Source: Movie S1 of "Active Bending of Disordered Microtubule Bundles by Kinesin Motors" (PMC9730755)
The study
The authors mix purified proteins in vitro, without cells: Taxol-stabilised microtubules from porcine brain tubulin, kinesin-1 (K401) motors joined into clusters by streptavidin, ATP, and PEG, which gathers the microtubules into bundles. They study the dynamics of the bundles and of the motor clusters within them.

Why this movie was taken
It is an example from the single-cluster tracking. The undiluted mixture was sealed in a thin chamber, giving bundles stuck to the glass and floating ones. Motor clusters carry Cy3-streptavidin, so they are fluorescent; the tubulin is partly HiLyte488-labelled. The movie is one greyscale panel, and the channel shown is not stated, so it is unsure whether the faint lines come from tubulin or motor signal. The blue dot and line appear to be the tracking overlay (current position and path). Fluorescence microscopy, 1 frame per second; the clock runs from 00:00:00 to 00:02:47. Scale bar 5 µm.

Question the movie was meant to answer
How, if at all, does an individual motor cluster move in the bundled network over time?

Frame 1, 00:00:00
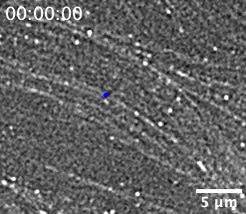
Kinesin-1 clusters and Taxol-stabilised microtubules form a minimal active network here. PEG crowds the filaments together by depletion, while each streptavidin core holds several K401 motors that can grip more than one microtubule at once. Kinesin-1 is known to step toward the microtubule plus end, about 8 nm per ATP. A cluster bridging antiparallel filaments can therefore slide them apart, whereas on parallel filaments it should mostly walk along or act as a crosslinker. The test is whether a single cluster walks, is carried by a moving bundle, stalls between opposing motors, or switches among these.

At time zero the network is already bundled: faint strands, many micrometres long, share a rough common direction, converging and splaying in places. The strands are probably microtubule bundles, seen through either tubulin or the motors decorating them. Compact puncta, most likely motor clusters, lie both along the strands and in the gaps between, where they may be stuck to the glass or bound to filaments too faint to see. One rod about 1 µm long could be an aggregate or a short, heavily decorated filament. The tracked cluster sits on or beside a faint bundle, probably bound to it. Neither its motion nor the filaments' polarity can be read from one frame.

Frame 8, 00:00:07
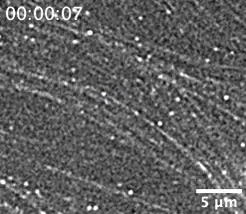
The network is driving some motor clusters while others, bound close by, stay put. The tracked cluster hardly moves: it holds its place for about 5 s, then shifts roughly 0.2 µm along its bundle, barely more than the jitter. That is far below the roughly 0.5-0.8 µm/s known for unloaded kinesin-1, so its motors are probably tethered by several attachments, opposed on antiparallel filaments, or stuck to glass.

Elsewhere, a pair of clusters at the lower edge of the network travels about 1.8 µm away from the scale-bar side, near 0.26 µm/s, keeping its spacing. Such matched motion suggests both ride one sliding filament, although two clusters walking at equal speed would look alike. At the lower left, another cluster runs about 1.5 µm the opposite way over the same seconds. Since kinesin-1 steps only toward plus ends, traffic in both directions probably means that the network holds filaments of mixed polarity, though polarity itself is not visible. Other clusters move in bursts: one advances mainly in the first two seconds and stops, another starts later, each covering about 0.7 µm. Stationary neighbours rule out stage drift, and the rod does not move, so it is probably anchored.

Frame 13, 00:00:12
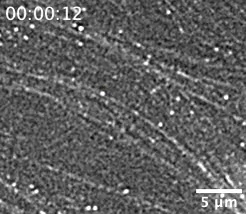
The network now moves neighbouring clusters in opposite directions along the same band of bundles. One small cluster sits almost still until about 8 s, then runs about 1.9 µm away from the scale-bar side, reaching 0.6 µm/s, within the known unloaded range of kinesin-1. The large cluster ahead of it starts after 9 s in the same direction, covers about 1 µm and slows from near 0.6 µm/s almost to a stop, as if meeting load or opposing motors. Two others go the opposite way, by about 0.6 and 0.9 µm, the second only after 10 s. Since kinesin-1 steps toward plus ends, this traffic probably reflects mixed filament polarity even within one band, with clusters either walking or riding on sliding filaments.

The tracked cluster shifts only about 0.15 µm, near jitter, so it remains effectively stalled. Motion so close by means ATP has not run out; its restraint is probably local.

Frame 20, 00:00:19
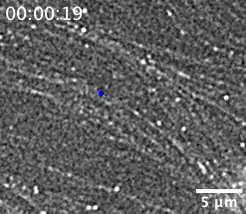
The network now drives some individual clusters back and forth. Beside the lower bundle, one cluster creeps about 0.4 µm toward the scale-bar side by 14 s, then runs back about 1.4 µm between 16 and 18 s, peaking near 0.7 µm/s, and stops. At the upper bundle junction, another steps forward 0.4 µm, pauses, then retreats about 0.8 µm over those same seconds, while the cluster beside it stays still. Kinesin-1 is not known to walk far backward, so each has probably switched to an oppositely oriented filament, or its carrier filament was pulled back by other motors. Recoil of a strained bundle could also do it; the shared timing hints at coupling, but two cases cannot show it.

A third cluster accelerates from about 0.14 to 0.7 µm/s over 2.2 µm, as if shedding restraint.

The tracked cluster takes a small step of about 0.3 µm away from the scale-bar side, mostly between 15 and 18 s. All its shifts so far point the same way and total about 0.6 µm, so its motors are restrained rather than inactive.

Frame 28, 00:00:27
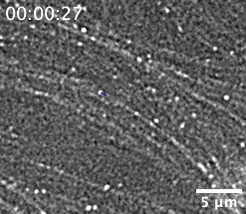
The network now appears to carry clusters along with their bundle rather than only letting them walk. On the lower strand, a bright cluster moves about 1.1 µm away from the scale-bar side, mostly after 23 s, and two marks farther along the strand shift about as far the same way. Matched displacement suggests a sliding filament with passengers, though equal-speed walking is not excluded.

Several other clusters shift 0.4-0.8 µm in that general direction, while others stay put, so this is not drift. Near the immobile rod, one cluster holds until about 24 s, then accelerates to roughly 0.8 µm/s, as if a restraint gave way. At the lower left, two touching clusters separate by about 0.8 µm by 23 s; one stays while the other stops again, so their attachments probably differ.

The tracked cluster does not measurably move. It had advanced about 0.6 µm earlier, so this is a pause rather than permanent anchoring: its motors are probably balanced for now by tethers or by opposing motors in the bundle.

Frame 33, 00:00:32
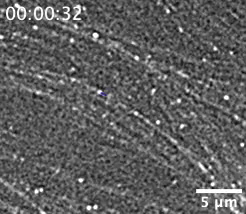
The network now drives neighbouring clusters apart on closely spaced strands. At the upper bundle, a bright cluster holds for a second, then runs about 1.4 µm toward the scale-bar side, speeding up from about 0.25 to 0.4 µm/s. Just below it, another waits until about 30 s, then goes about 0.9 µm the opposite way. Adjacent antiparallel filaments probably explain this, by walking or by sliding; the overlapping timing could reflect coupling.

On the lower strand, the bright cluster covers about 2.9 µm, up to 0.8 µm/s, before slowing in the last second. That resembles lightly loaded stepping, but the strand fades ahead of it, so carriage by a sliding filament cannot be excluded.

A cluster near the central bundle advances about 0.7 µm by 29 s, then returns about 0.4 µm, suggesting elastic recoil or switching of opposing motors. A doublet turns nearly in place, probably held by a flexible tether.

The tracked cluster stays put, still paused about 0.7 µm from its start, so its restraint is longer-lived than that of its neighbours.

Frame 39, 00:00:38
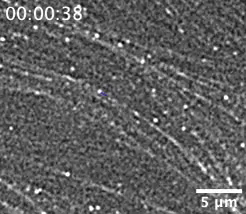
The network now pulls apart clusters that had shared one spot. On the upper bundle, the bright cluster moves about 0.7 µm toward the scale-bar side, then resolves into two by 35 s. One continues to about 2.8 µm in total, at roughly 0.5 µm/s before slowing near 0.2 µm/s; the other returns about 0.5 µm, almost to its start. They were probably two clusters overlapping or loosely linked. When the leader broke free, the other may have been drawn back by an elastic tether or by opposing motors; its gradual return over 3 s fits either.

Farther along, another cluster steps about 0.7 µm, mainly between 34 and 35 s, and stops just short of a stationary neighbour. The bright cluster on the lower strand resumes its run, covering about 1.8 µm more away from the scale-bar side before halting at 36 s, as if meeting resistance or a filament end. The cluster released beside the rod also keeps running that way, about 2 µm at 0.3-0.4 µm/s, so both show that long, lightly loaded transport is possible here.

The tracked cluster still does not move, though its neighbours keep starting and stopping.

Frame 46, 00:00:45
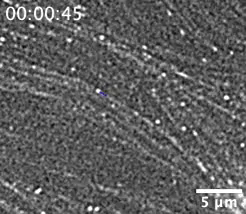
The network sends several clusters down the upper bundle, and most of them halt. The bright leader covers about 2.7 µm toward the scale-bar side at 0.4-0.6 µm/s, then almost stops after 44 s. Two clusters behind it, apparently the same pair throughout, run about 2-3 µm and stop by 44 s near a neighbour that never moved. They could be meeting opposing motors, a crosslink or a filament end, either by walking or on sliding filaments. Another cluster slips back about 0.35 µm, advances about 1 µm between 40 and 42 s, then holds.

The bright lower-strand cluster, halted since 36 s, smears and shifts sideways off its strand by roughly 0.8 µm at 43 s and is gone by 44 s. It probably unbound and diffused out of focus, since bleaching would not displace it.

The tracked cluster shifts about 0.15 µm away from the scale-bar side near 39-40 s, then holds. Its small shifts now total about 0.85 µm, all in one direction, so it creeps slowly and intermittently, near 0.02 µm/s. Such one-way progress is better explained by motors working against tethers, or by a slow carrier filament, than by anchoring to glass.

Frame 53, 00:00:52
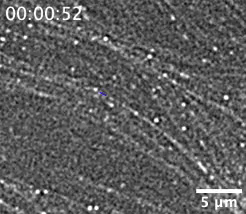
The network mixes slow creep, recoil and accumulation here rather than fast runs. The tracked cluster holds until about 48 s, then shifts roughly 0.3 µm away from the scale-bar side, most clearly in the last second. This repeats its earlier direction, supporting intermittent creep, probably as opposing or tethering attachments briefly yield. It is now about 1.2 µm from its start, an average near 0.023 µm/s.

On the upper bundle, the leading cluster advances about 0.8 µm by 47 s, then slips back about 0.4 µm and stops, which fits elastic recoil or a counter-pull. Farther along, one cluster closes on a stalled neighbour and merges with it optically, while another creeps 0.9 µm at 0.13 µm/s close beside them. That block is therefore probably local to one filament or attachment.

At the lower left, a compact doublet separates after 47 s to about 0.9 µm: one cluster leaves while its partner stays, so they were either weakly linked or merely overlapping.

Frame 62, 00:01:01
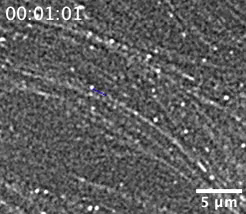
The network is still letting the tracked cluster creep in bursts rather than walk freely. It moves about 0.25 µm by 55 s, holds to 58 s, then gains about 0.2 µm, again away from the scale-bar side. It is now about 1.65 µm from its start, an average near 0.03 µm/s. Repeated one-way creep favours walking against tethers, or riding a slow bundle, over glass anchoring.

On a strand less than 1 µm away, a cluster leaves a stationary partner and runs about 2.5 µm the same way, slowing from about 0.5 to 0.2 µm/s. The tracked cluster's restraint is therefore probably local.

Above the large immobile cluster, an elongated streak that had stayed in place since the start begins to glide, about 0.5 µm lengthwise toward the scale-bar side by 55 s. It is probably a short microtubule or bundle coming under motor force, though a row of clusters could look similar.

On the upper bundle, one cluster advances about 1.8 µm toward the scale-bar side and slows to a stop by about 60 s. Farther along, another holds until 56 s, then moves about 0.9 µm the opposite way, again suggesting mixed polarity.

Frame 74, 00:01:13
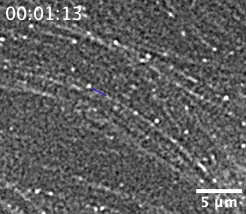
The bundle holding the tracked cluster yields in another short step. The cluster stays put until about 67 s, moves roughly 0.35 µm away from the scale-bar side by 70 s, then holds, keeping its average near 0.03 µm/s. A second cluster runs about 1 µm toward it on the same bundle between 62 and 66 s, halts about 1.3 µm ahead and brightens, perhaps by meeting a smaller cluster coming the other way. Traffic in both directions here suggests that the tracked cluster's bundle also holds antiparallel filaments. During the tracked step this neighbour shifts back by about as much, which favours a shared sliding filament, though one small matched step cannot exclude simultaneous walking. By 73 s only a faint streak remains there, so it may have unbound or left focus.

The streak above the large immobile cluster glides again, about 0.7 µm toward the scale-bar side between 67 and 73 s.

Beside the upper bundle, a cluster covers about 2 µm away from the scale-bar side, pausing at 67-69 s. Farther along, another apparently passes close beside a stationary cluster and slows from about 0.35 to 0.1 µm/s, so the neighbour is at most a drag, perhaps through crosslinks, rather than a complete block.

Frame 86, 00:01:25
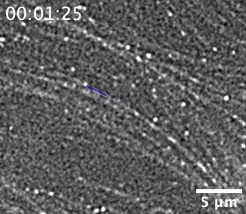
The bundles drive one cluster through a full reversal while the tracked cluster creeps on. Beyond the central bundle, a bright cluster advances about 1.2 µm toward the scale-bar side by 77 s, pauses, then runs back about 1.7 µm at up to 0.4 µm/s and slows by 85 s. It ends about 0.5 µm behind its start, so recoil of strain built up during that outward run cannot be the whole cause. A switch to an opposite filament, or a carrier filament pulled back, is more likely.

The tracked cluster gains about 0.4 µm in small increments, about 0.03 µm/s, away from the scale-bar side. This matches its earlier average but is less step-like, suggesting motors gradually working against tethers or riding a slow bundle. On the upper bundle, a cluster creeps equally far the same way beside a stationary neighbour, so slow creep is not unique to the tracked one.

Nearby, a bright cluster shifts about 0.45 µm, holds from 77 to 83 s, then jumps about 1.1 µm toward the scale-bar side, as if a restraint gave way.

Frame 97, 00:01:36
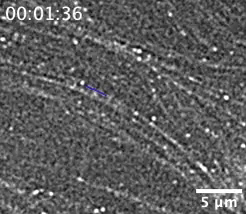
The network now moves one cluster long and smoothly while the tracked cluster takes another short step. Between the central bundle and the outer strands, a bright cluster runs about 3.8 µm toward the scale-bar side, holding near 0.4-0.5 µm/s until 94 s, then stops within about 2 s. The steady pace suggests constant load, by processive multi-motor walking or riding a sliding filament too faint to see. The abrupt halt suggests an obstacle, crosslink or filament end.

The tracked cluster shifts about 0.3 µm away from the scale-bar side, mostly at 87-89 s, then barely moves, again averaging near 0.03 µm/s. A cluster beside the central bundle, roughly 8 µm off, shifts about 0.25 µm the same way at that time. Shared tension could link them, but a cluster between them stays fixed, so the whole bundle did not slide and coincidence remains possible.

On the upper bundle, one cluster advances about 1 µm in two steps and pauses beside a stationary neighbour.

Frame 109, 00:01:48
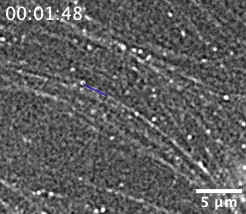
The bundle is holding the tracked cluster again. It does not measurably move for the whole 12 s and stays about 2.8 µm from its start, still averaging near 0.026 µm/s, so long holds broken by short, one-way steps remain its main mode.

The strand behind it, next to the rod, becomes brighter over about 2 µm from 96-108 s, while the rod stays fixed. A filament may have slid in, or settled into focus; either way the tracked cluster was not carried.

On the strand beside the rod, one cluster moves about 2.2 µm away from the scale-bar side, continuing a path that began level with the rod's far end near 86 s. It slows from about 0.25 µm/s and halts by 107 s, about 4 µm along, as if load had built up or it had met opposing motors. Being visible throughout, it was delivered along the filaments rather than bound here from solution.

On the upper bundle, one cluster runs about 1.2 µm toward the scale-bar side within 2 s, then creeps. Farther along, another goes about 2 µm the opposite way, apparently fastest after 104 s, again suggesting mixed polarity. Beside its path, a pair repeatedly closes and separates by about 0.6 µm, probably tethered.

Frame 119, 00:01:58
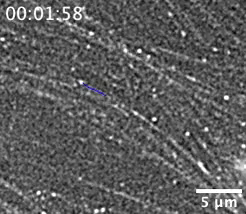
The network releases one cluster into a long run on the upper bundle while the tracked cluster stays nearly stalled. Where the bright cluster was, two become distinct by about 110 s. One runs roughly 3.3 µm away from the scale-bar side between 111 and 118 s, at up to about 0.6 µm/s with a brief pause near 115 s. That is within kinesin-1's known range, so its motors are probably lightly loaded, although a sliding filament could carry it. The other wanders by about 0.5 µm each way, as expected for a tethered cluster. The nearby pair loses one member by 110 s while its partner stays. The missing one may be the wanderer, so any tether between them probably gave way.

At the lower left, one cluster advances about 0.5 µm, then slips back about half that beside its fixed partner, fitting elastic recoil.

The tracked cluster shifts only about 0.1 µm in its usual direction, mostly by 113 s. This barely exceeds jitter and lowers its average slightly, to about 0.025 µm/s, so its restraint persists.

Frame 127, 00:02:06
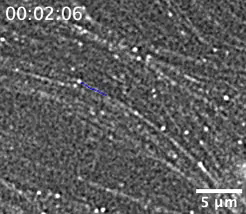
The network now runs two-way traffic on neighbouring strands while the tracked cluster keeps creeping. At the upper bundle, one cluster moves about 1.7 µm toward the scale-bar side at 0.3-0.4 µm/s, then stops by 123 s close to two neighbours. Roughly 1 µm beside it, another apparently passes the opposite way over about 1.9 µm. This again fits mixed filament polarity, by walking or sliding.

Farther back along that band, two clusters each advance about 1.2 µm away from the scale-bar side, stop at different times, and slip back 0.2-0.4 µm. That small return suggests they had strained a tether or met opposing motors.

A cluster beside the central bundle barely moves until 121 s, then accelerates to about 0.3 µm/s and covers about 1.4 µm along it toward the scale-bar side, as if restraint were released gradually.

The tracked cluster gains about 0.2 µm in its usual direction, without a clear step. It is now about 3.2 µm from its start, which keeps the average near 0.025 µm/s, so its restraint remains local.

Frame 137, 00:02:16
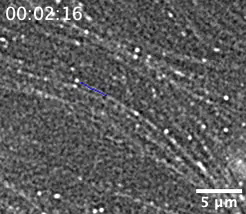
The network now gives its clearest sign yet of filament sliding. Above the large immobile cluster, the streak, 1-1.5 µm long, glides about 1.4 µm lengthwise, away from the scale-bar side, at roughly 0.15 µm/s. This undoes its earlier glides toward the scale-bar side and returns it close to where it first lay. It is probably a short microtubule or bundle pushed by motors, though a row of clusters walking together could look similar.

The tracked cluster holds until about 133 s, then moves roughly 0.25 µm in its usual direction, mostly after 134 s. A spot less than 1 µm away does not move, so its restraint yielded locally. The net average stays near 0.025 µm/s.

Near the rod, three clusters advance 0.5-0.7 µm toward the scale-bar side, then stop between 129 and 134 s, as if meeting tethers or opposing motors. Another shuttles about 0.5 µm back and forth until 129 s, then runs about 2 µm the opposite way with a brief pause, probably after switching filaments or gaining the upper hand over opposing motors.

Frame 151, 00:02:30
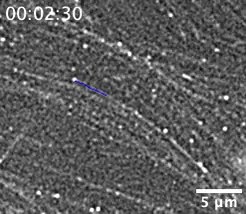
The network reverses both a cluster and a sliding filament while the tracked cluster takes another small one-way step. Beside the rod, the cluster that had halted about 4 µm along its strand runs about 3.4 µm back toward the scale-bar side by 146 s, up to about 0.4 µm/s, then turns again. Kinesin-1 is not known to walk far backward, so it probably changed to an opposite filament, or its carrier was pulled back. Above the large immobile cluster, the streak stays near its place until about 146 s, then moves roughly 0.9 µm back, still compact. Separately walking clusters would be unlikely to reverse together, so this favours a short microtubule or bundle whose dominant motors changed, although recoil is possible.

The tracked cluster shifts about 0.3 µm in its usual direction, mostly between 138 and 141 s, then holds; its net average stays near 0.025 µm/s.

On the upper bundle, a pair jitters until 145 s before both move away from the scale-bar side, about 2 and 0.7 µm, as if released from unequal tethers.

From about 144 s a bundle nearly perpendicular to the others enters focus at the network's left edge, about 3.5 µm long by 150 s, probably floating.

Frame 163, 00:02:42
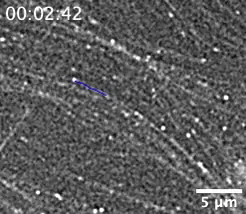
The network drives its gliding streak further backward while the tracked cluster stays held. The streak runs about 2.1 µm lengthwise toward the scale-bar side by roughly 156 s, peaking above 0.5 µm/s, then stops. With its earlier 0.9 µm return, this carries it more than 1 µm past any place it had occupied, so recoil of the strain from its outward glide cannot explain it alone. A short filament handed over to opposing motors fits better.

Beside the rod, the shuttling cluster turns again and runs about 3.4 µm away from the scale-bar side by 162 s, ending close to its former halt, so the same strand supports repeated travel both ways. Nearby, the cluster that made the long smooth run before 95 s now creeps back about 0.5 µm at 0.04 µm/s, nearly as slowly as the tracked cluster. One cluster can therefore show both fast and slow modes, probably set by load.

On the upper bundle, one cluster moves about 0.9 µm away from the scale-bar side, mostly in the first 2 s; its neighbour waits until about 158 s, then goes about 1 µm the opposite way.

The perpendicular bundle stays partly in focus and swings sideways by up to about 1 µm, as a floating bundle would.

The tracked cluster has been held for about 20 s, which lowers its average to 0.023 µm/s.

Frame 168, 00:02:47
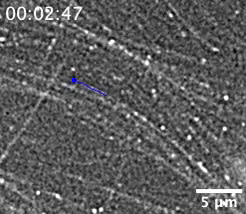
A long bundle now drifts through the focal plane across the network, while the tracked cluster stays held. The bundle, nearly perpendicular to the others, fades after 162 s, then returns longer by 165-166 s, shifted sideways by roughly 0.5 µm. Motors push along filaments, so this sideways, in-and-out motion suggests a floating bundle moving passively or swung by distant forces, not local sliding. It passes about 2 µm from the tracked cluster without displacing it.

On the upper bundle, one cluster moves about 1.2 µm toward the scale-bar side at a fairly steady 0.25 µm/s, closing on a neighbour that stays put, so ATP-driven motion continues to the end.

The tracked cluster therefore covers about 3.8 µm in 167 s, near 0.023 µm/s: short one-way steps and slow creep between holds, the last about 25 s. Local restraint is likely, from tethers or opposing motors. Whether the cluster walks or rides a slow filament remains unresolved, since filament polarity is not visible.

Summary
Kinesin-1 clusters use ATP to pull on PEG-bundled microtubules, and what each cluster does depends on its local filaments and load. From the first seconds some clusters ran in opposite directions while close neighbours stayed fixed, which probably reflects mixed filament polarity. Bidirectional filament sliding is also known in depletion bundles driven by another motor, kinesin-14 (PMC11268426). Many runs reached 0.3–0.8 µm/s, overlapping known kinesin-1 speeds, then ended in halts, small slips back or reversals (16–18, 77–85 s). A cluster beside the rod shuttled: about 4 µm out (86–107 s), 3.4 µm back (136–146 s) and about 4 µm out again by 162 s. Some clusters separated (35, 47 s), and others moved with matched spacing, which suggests a shared carrier. An elongated streak glided toward the scale-bar side (50–73 s), back (mostly 126–136 s), then about 3 µm toward it again (146–156 s), the best sign of filament sliding. From about 144 s a nearly perpendicular bundle swung through focus, probably floating. Activity lasted to the end, so ATP did not run out.

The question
The tracked cluster moves slowly and in one direction along its bundle: about 0.7 µm from its start by 32 s, 2.0 µm by 73 s, 2.9 µm by 118 s and 3.75 µm by 167 s, averaging 0.023 µm/s. Short steps (15–18, 51–55, 67–70, 87–89, 133–136, 138–141 s) alternate with holds, the last about 25 s, with no clear reversal. Creep this slow beside fast neighbours suggests local restraint by tethers or opposing motors. The movie answers partly: it shows how this cluster moves, but not whether it walks or rides a sliding filament, because polarity and single filaments are not resolved. One track also cannot represent all clusters: others here run, stop and reverse, and in another movie of the same study the tracked cluster goes out about 4.8 µm by 67 s and returns about 3.5 µm by 99 s.

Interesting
1. A cluster that ran 3.8 µm at about 0.43 µm/s (86–95 s) later crept back about 1.5 µm at 0.04 µm/s (128–164 s), in the tracked cluster's direction and almost as slowly. Slow creep may therefore be a loaded state that any cluster can enter, or passive riding on a slow filament, rather than a property of a weak cluster. The motion is fairly certain, the cause is not. Test: polarity-marked microtubules, and clusters with different motor numbers.

2. The streak's return of about 3 µm (146–156 s) took it more than 1 µm beyond any place it had been before. A short filament may have been handed to opposing motors, because recoil of its earlier strain alone falls short. Moderately sure; a row of clusters could mimic a filament. Test: sparse, separately labelled microtubules imaged together with the motors.

3. Several running clusters stopped close to stationary neighbours (about 44 and 123 s), while another apparently passed one and only slowed (67–73 s). Fixed clusters could be crosslinks that block or drag only on shared filaments. Low confidence, since chance and filament ends also fit. Test: vary cluster density, bleach-count motors, and compare stopping sites with randomised positions.

